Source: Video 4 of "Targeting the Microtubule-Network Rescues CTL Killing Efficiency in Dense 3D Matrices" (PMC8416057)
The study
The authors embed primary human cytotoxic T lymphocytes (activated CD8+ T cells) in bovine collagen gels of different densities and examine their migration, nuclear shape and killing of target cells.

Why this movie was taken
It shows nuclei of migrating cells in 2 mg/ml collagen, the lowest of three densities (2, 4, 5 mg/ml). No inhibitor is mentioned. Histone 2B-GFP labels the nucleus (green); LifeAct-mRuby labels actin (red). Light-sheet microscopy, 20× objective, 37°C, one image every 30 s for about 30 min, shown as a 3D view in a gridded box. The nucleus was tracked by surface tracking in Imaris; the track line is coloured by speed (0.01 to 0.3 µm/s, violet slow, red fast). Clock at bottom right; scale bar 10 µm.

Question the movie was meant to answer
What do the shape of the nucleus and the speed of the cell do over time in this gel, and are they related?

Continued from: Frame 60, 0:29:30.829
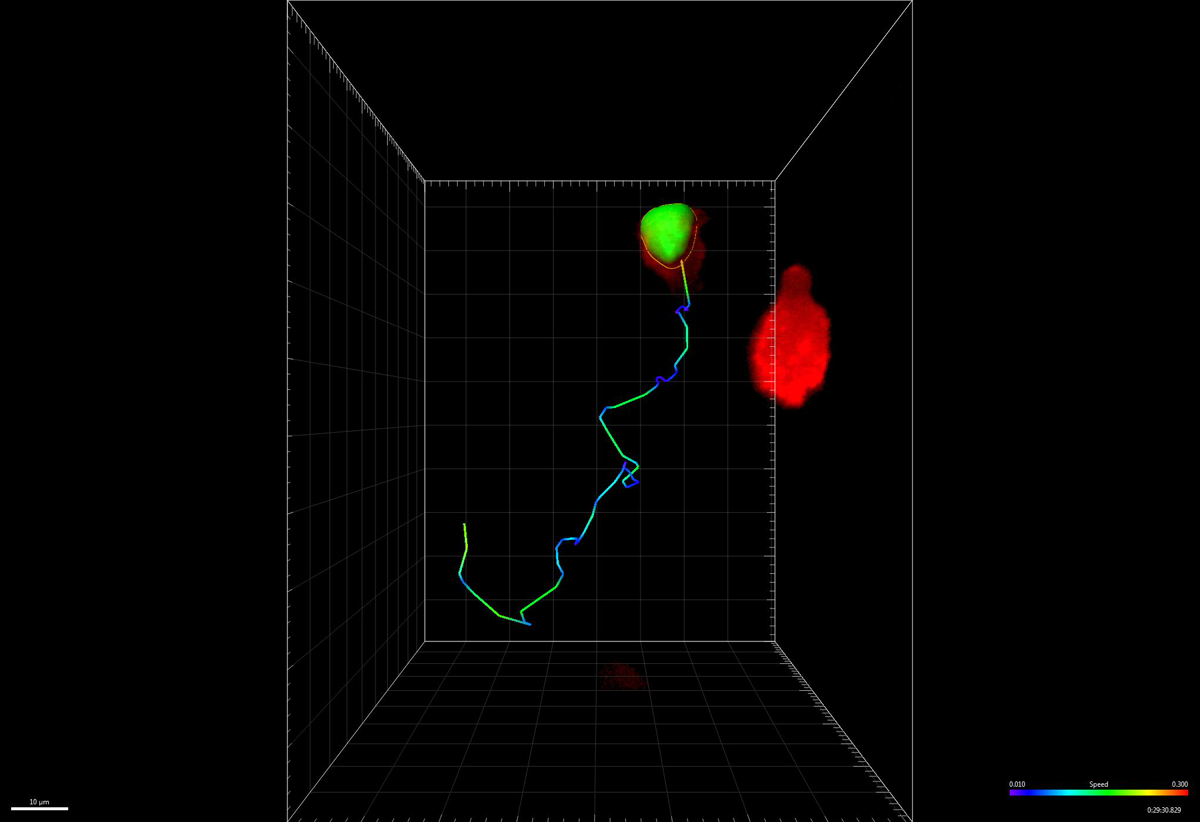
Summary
The T cell crawls in bursts: it forms a front-rear axis, brings its nucleus along, loses the axis and searches again. In about 30 minutes it travels roughly 60 µm net in projection. At 0:30 the nucleus is drawn out with a notch on one side, and it is compact by 1:00. At 2:30-3:00 the chromatin branches, then shifts into one arm as the cell turns. Repeated slowing follows, with F-actin probes on changing sides (5:30, 8:00). From 11:30 to 15:00 the nucleus raises and withdraws lobes while wandering with little advance. It then slips sideways and probably in depth as a round body (15:30), tapers, forms a shallow waist and rounds up (16:30-17:30), probably having passed a constriction. Later pauses (20:30-23:00, 25:30-27:30) leave it mostly smooth and rounded. The final run (28:30-29:30) starts with a mild waist and reaches its highest speed, about 0.27 µm/s, after the nucleus has become more compact. During runs, F-actin usually lies behind and beside the nucleus, fitting rear contraction pushing it, although myosin and collagen were not labelled.

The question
The movie answers this partly. The nucleus repeatedly changes between round, elongated, lobed and mildly waisted forms even in this loosest gel, and speed alternates between near-stalls (0.02-0.03 µm/s) and runs. The two are related only loosely: across the 60 frames, elongation of the nuclear outline and track speed have a rank correlation of about 0.4. Elongation or a waist accompanies faster movement at 17:00, 19:00, 24:00 and 28:30, and rounded nuclei are slow at 20:30 and 25:30-27:30. However, the lobed nucleus at 11:30 is slow, and round or compact ones move fast at 15:30 and 29:00-29:30. Deformation along a stable front-rear axis seems to go with speed better than shape alone, though polarity was judged by eye. One cell, shape seen only in projection, F-actin lying over the nucleus and possible rotation prevent a firm correlation. Sampled frames of the 5 mg/ml companion movie show deeper hourglass nuclei, but two single cells cannot establish an effect of density.

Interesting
1. F-actin probes several sides during pauses while the nucleus is often smooth (8:00, 20:30-23:00). Some stalls may therefore be lost polarity rather than nuclear trapping. I am moderately confident. Imaging fibres and a myosin reporter together, or placing cells in a chemokine gradient, would test whether steadier polarity shortens pauses.

2. The nucleus branches, then favours one arm (2:30-3:00; branching again at 11:00-11:30). It may help choose between pores, as other amoeboid leukocytes use a forward nucleus to select larger ones (PMC12307229). Confidence is low to moderate, because fibres are invisible and rotation could mimic lobes. Forked microchannels with unequal openings, with lamin A/C levels altered, would test it.

3. The LifeAct-brighter neighbour keeps a rear knob from about 16:30 to 29:30, yet from 20:30 it covers less distance than the tracked cell (about 15 against 26 µm net in projection). Stable polarity may thus not guarantee speed, or high LifeAct may slow actin turnover; a Lifeact fusion causes dose-dependent artefacts in other cells (PMC6397297). Confidence is low: it is one cell, with motion in depth unmeasured. Staining uropod markers and comparing speed across LifeAct levels would help.

